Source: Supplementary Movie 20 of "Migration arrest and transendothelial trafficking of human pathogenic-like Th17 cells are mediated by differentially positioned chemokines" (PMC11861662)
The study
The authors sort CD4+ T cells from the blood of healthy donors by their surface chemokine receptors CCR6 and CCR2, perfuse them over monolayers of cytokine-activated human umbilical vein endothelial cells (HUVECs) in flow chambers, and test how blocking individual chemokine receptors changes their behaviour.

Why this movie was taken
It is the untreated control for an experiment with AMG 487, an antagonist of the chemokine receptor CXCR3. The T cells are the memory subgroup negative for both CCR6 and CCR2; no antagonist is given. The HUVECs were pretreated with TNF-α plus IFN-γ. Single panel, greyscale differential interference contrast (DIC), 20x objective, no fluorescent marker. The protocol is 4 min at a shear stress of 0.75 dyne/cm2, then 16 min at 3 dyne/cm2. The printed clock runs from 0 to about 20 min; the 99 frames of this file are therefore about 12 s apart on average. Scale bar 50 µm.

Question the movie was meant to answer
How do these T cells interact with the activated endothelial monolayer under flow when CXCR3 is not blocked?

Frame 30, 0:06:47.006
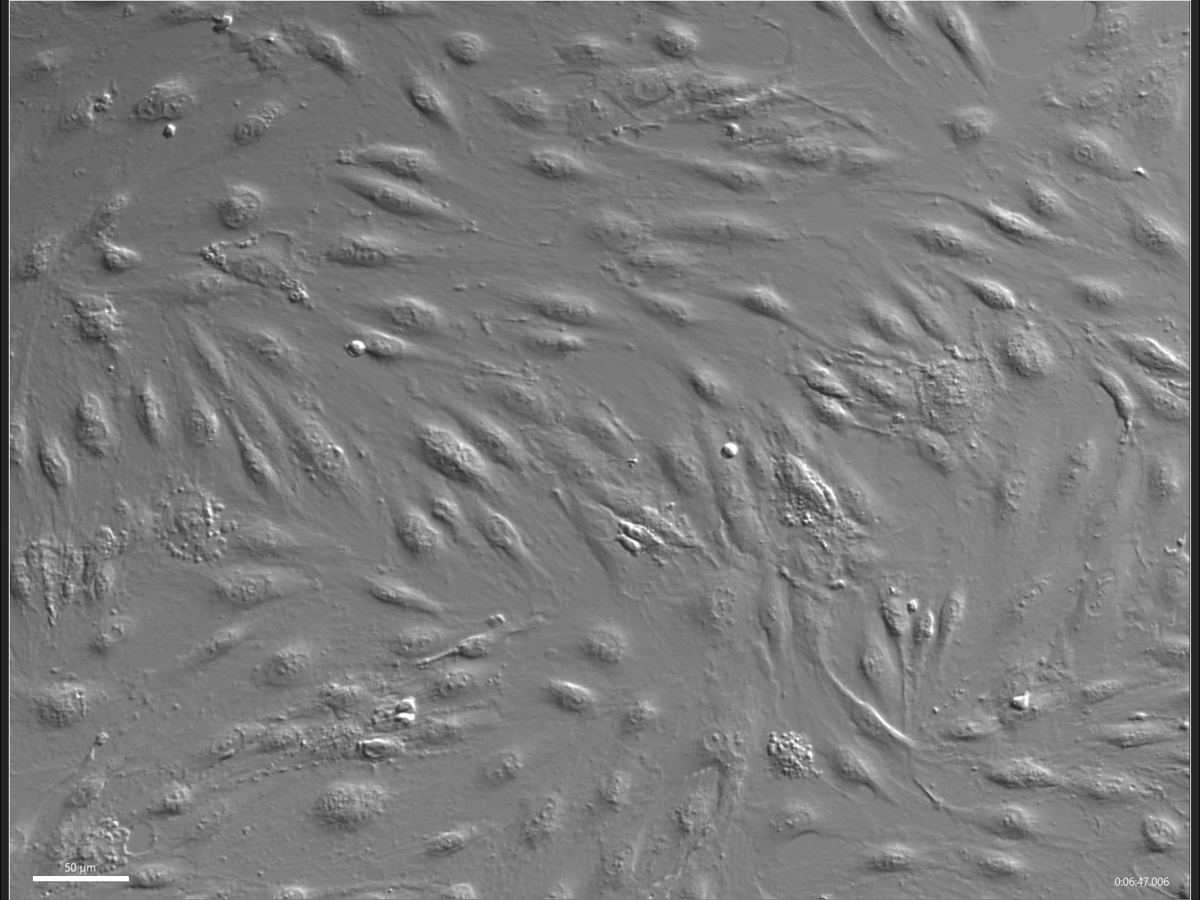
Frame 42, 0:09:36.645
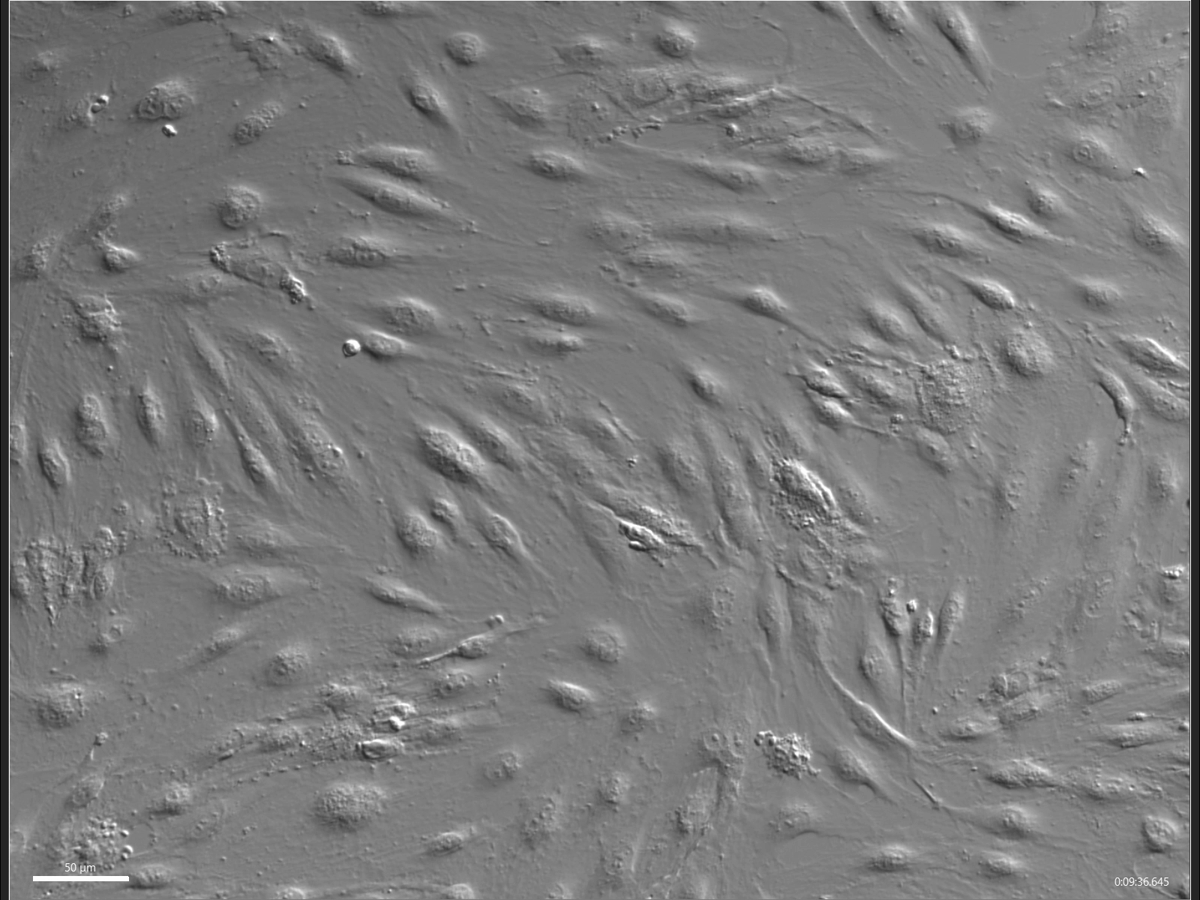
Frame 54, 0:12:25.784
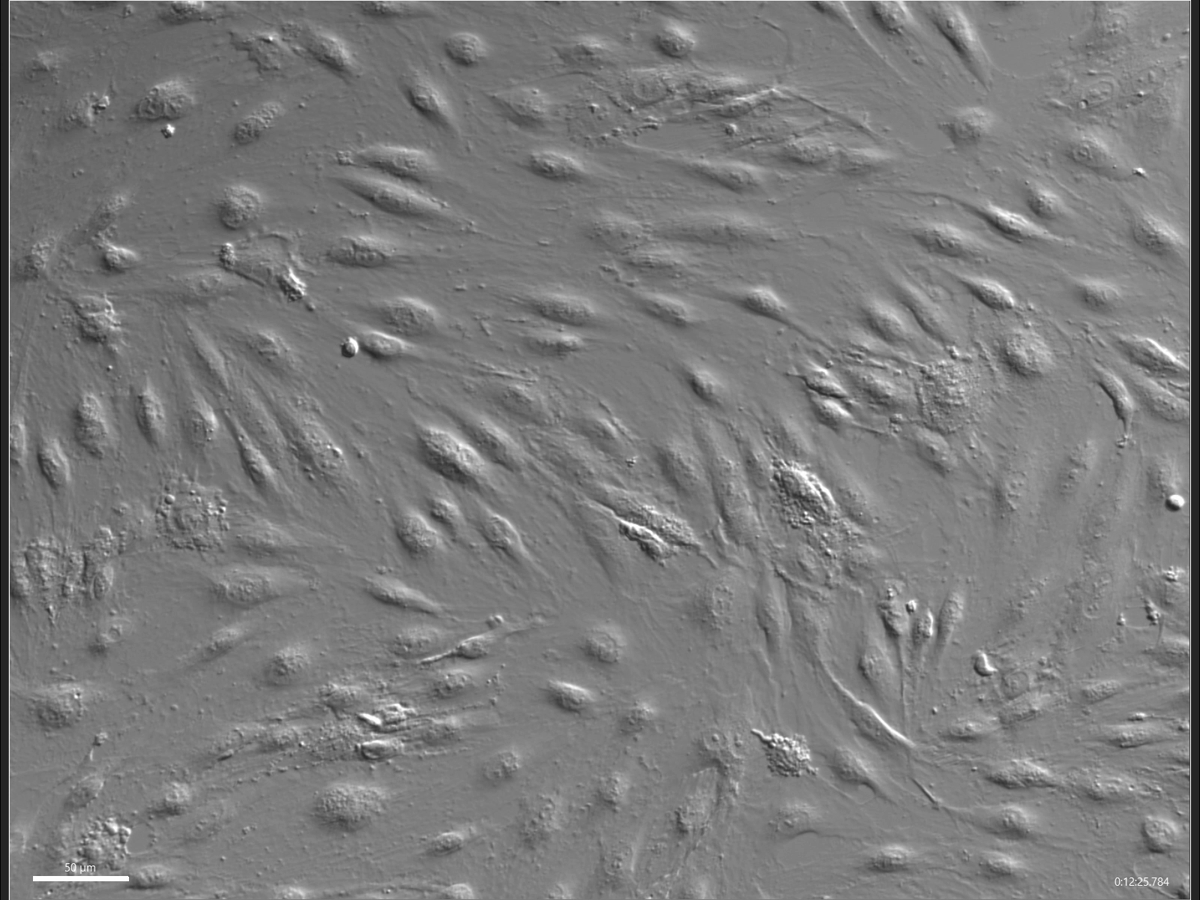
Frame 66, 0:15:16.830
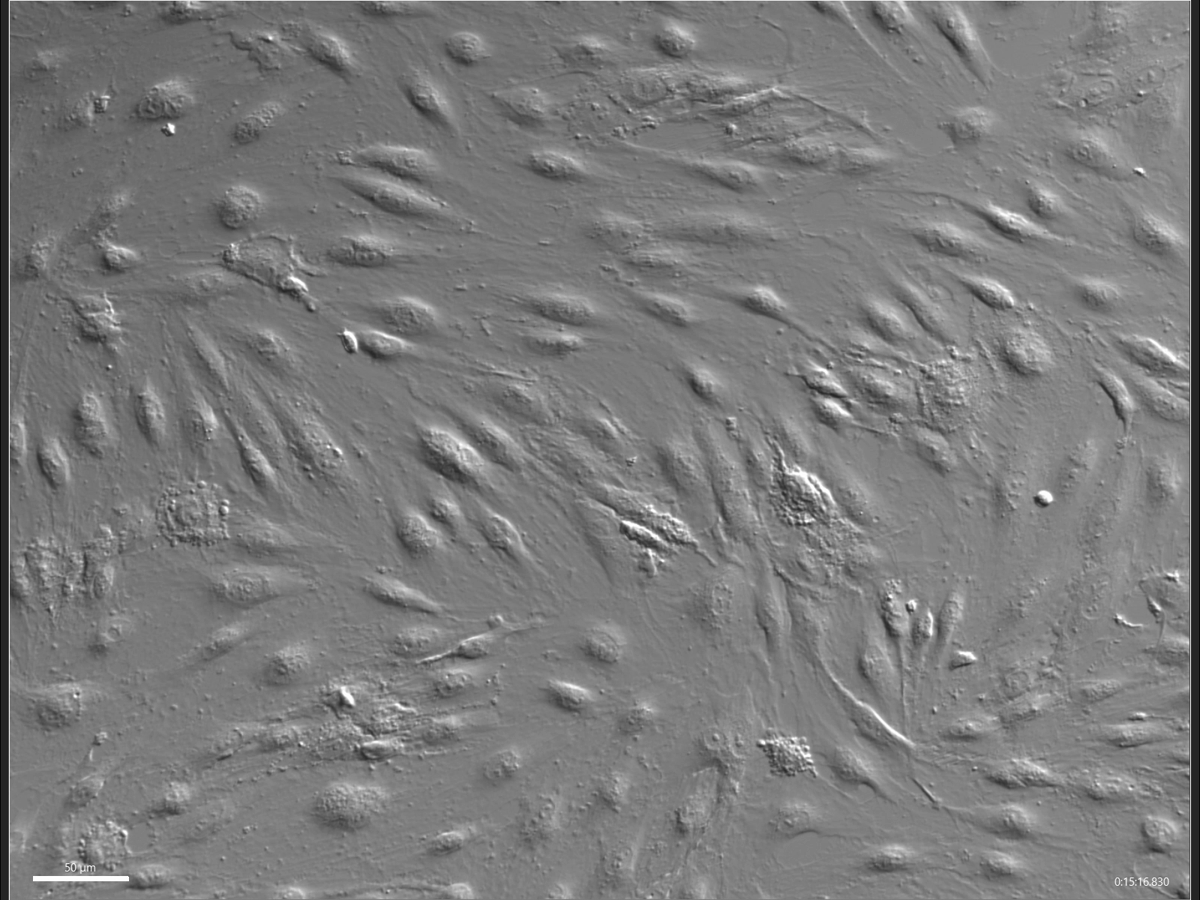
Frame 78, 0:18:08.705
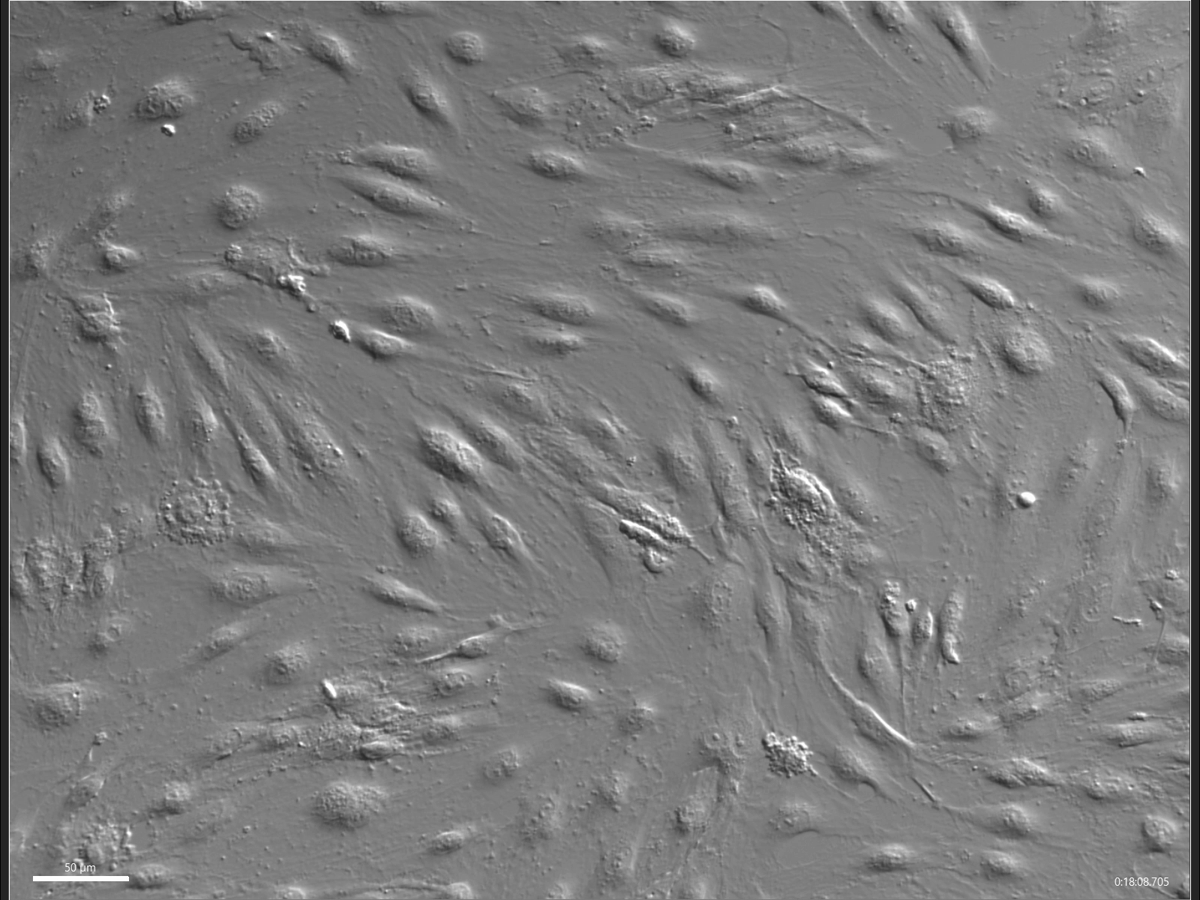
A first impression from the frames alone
A low-relief patch stays behind after the T cell body re-emerges and crawls away. Seen: the bright T cell is replaced by a broad, low patch (frames 36-44). A compact, crescent-like or lobed body then separates on the downstream side (47-58) and crawls off. A textured patch is still visible at the original site in about frames 47-61 and then fades. If the patch had been only the flattened T cell, it should have left with the body. Inference: the patch may be partly endothelial, such as a membrane cup or dome, a lifted margin, or a healing ventral lamella after an aborted crossing. It could also be a trailing part of the T cell or a second hidden cell. This matters because loss of brightness plus a low patch is the notes' main sign of diapedesis.

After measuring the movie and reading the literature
The patch left behind was mostly already there
In the one T cell examined, which dimmed, brightened and crawled off, most of the textured patch at its former site was endothelial relief present just before it came, plus a thin streak and a few bumps that faded within about three minutes.

This report concerns one T cell at one site. Two tests that would settle what the residue is, membrane labels and depth, cannot be run on this unlabelled 20x movie, and the full sequence was not scored in other cells.

The cell arrests on the lower-right endothelium at frame 17 and stays bright until frame 34. It moves left into the groove beside an endothelial nucleus and loses relief: its peak brightness falls from 254 to 167 at frame 43 and is back to 250-254 at frames 45-46. It then crawls up and left. Neighbouring endothelium keeps its relief and drift is negligible, so the two-minute dimming is real.

The first reader's main point was that a patch stays behind. I applied the reader's own refutation test. Contrast at the site was 12.2-12.9 before arrival, up to 15.5 during, and 12.5-13.3 after. The fine pattern just before entry matches that after departure with a correlation of 0.87, like comparison windows elsewhere (0.86). Against this, the earliest frames match the late ones less well (about 0.5 against a null of 0.75-0.8), although much of that change predates the body's entry. The broad patch is therefore most likely old endothelial relief, covered and then uncovered.

Something small does remain. A thin streak 6-8 um long and a few bumps lie where the cell's rear had been. They keep their position and fade by about frame 59. Box-wide excess passes the 95th percentile of comparison windows only until about frame 49-50, and the nearby body's filter halo may add to the later signal. The subtraction also forces the residual toward zero near frames 66-73, so only a transient residue is tested.

Its cause is untested. Relaxing endothelial surface and a trailing T-cell tail are about equally plausible. A second cell is unlikely. No ring, pore or spreading lamella is seen. Whether the cell was partly under an endothelial edge is open: loss of the dark shadow marks cells under the monolayer in other work, yet this cell keeps a dark side while dim.

A coarse proxy found residuals at vacated sites in Movies 19 and 21 but hardly in Movie 17, with contamination by neighbouring bodies; it does not show that this event repeats.

The source paper scores transmigration by stepwise darkening and plots none for this subset; the passages read do not discuss reversible dimming. The nearest work opened already describes T cells flattening under endothelium that recovers behind them. What is left is a caution from one cell: compare background relief with frames just before arrival, and follow a darkened cell to its end.

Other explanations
1) Endothelial cup, dome or ventral lamella after an aborted crossing. For: brightness is lost beside a nucleus and border and regained; the streak stays in place. Against: no ring, pore or spreading lamella is seen, and the broad texture predates the cell. Untestable for membrane or depth at 20x DIC. About 0.1 for a specific cup or healing lamella.

2) T-cell tail or retraction material. For: at f44-50 the bright residue abuts the body's rear and lies along its exit path. Against: it stays put and fades rather than visibly following the body. About 0.4 for the residue.

3) Second hidden T cell. Against: one trackable body, no second body emerges, site excess falls to 0. About 0.03.

4) Focus, drift, filter halo or splice artefact. Against: stable drift and control relief; near-identical frames occur only from f88. For: the body's filter halo may inflate the residue at y 680-690 until about f57. About 0.03 for the dimming, about 0.15 for much of the residue after f50.

5) Partial crossing and return, against apical flattening. Loss of DIC shadow marks T cells under endothelium in published DIC plus interference work, but a dark left side is still visible at f38-44 here. Partial under-edge excursion about 0.35; apical flattening or wedging about 0.65.

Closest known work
Nearest: PMC5810271 (passages read): T cells on and under TNF-treated endothelium by DIC plus interference reflection; protrusions through junctions, loss of DIC shadow when under, flattening, and mention of viscoelastic recovery of endothelial cytoplasm. Same: flattening, shadow criterion, the idea of endothelial recovery. Differs: completed crossings with a depth readout. Left as new here: only one unlabelled example of a fading residue after a reversible dimming, cause unknown.

PMC4800500 (passages read): validates the DIC shadow criterion; T cells skirt endothelial nuclei. No residue in the passages read.
PMC4737874 (passages read): endothelial pores close directly behind leukocytes; cites ventral lamellipodia. Fluorescent; neutrophils and monocytes.
PMC8437435 (passages read): leukocytes turn back at junctions and go under endothelial protrusions. Neutrophils.
PMC5869018 (passages read): similar assay with MAIT cells; nothing on residues in passages read.
PMC10431918 and PMC13694715 (abstract openings only): uropod detachment, the nearest lead for the tail reading.
PMC3639391 could not be opened.

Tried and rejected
Comparing post-departure frames only with f8-16 showed a lasting change (RMS about twice the null), which goes against 'unchanged texture'; because much of it was already present at f24-28, f26-29 was used as the before state. Choosing that template was a judgement made after seeing the data. The blob tracker caught only the bright rim at f41-42, so its minima there are not used as evidence of shadow loss (a check against images). The cross-movie proxy is contaminated by neighbouring T cells and is not used as evidence of a shared phenomenon. The 4-frames/s originals are not in this file.

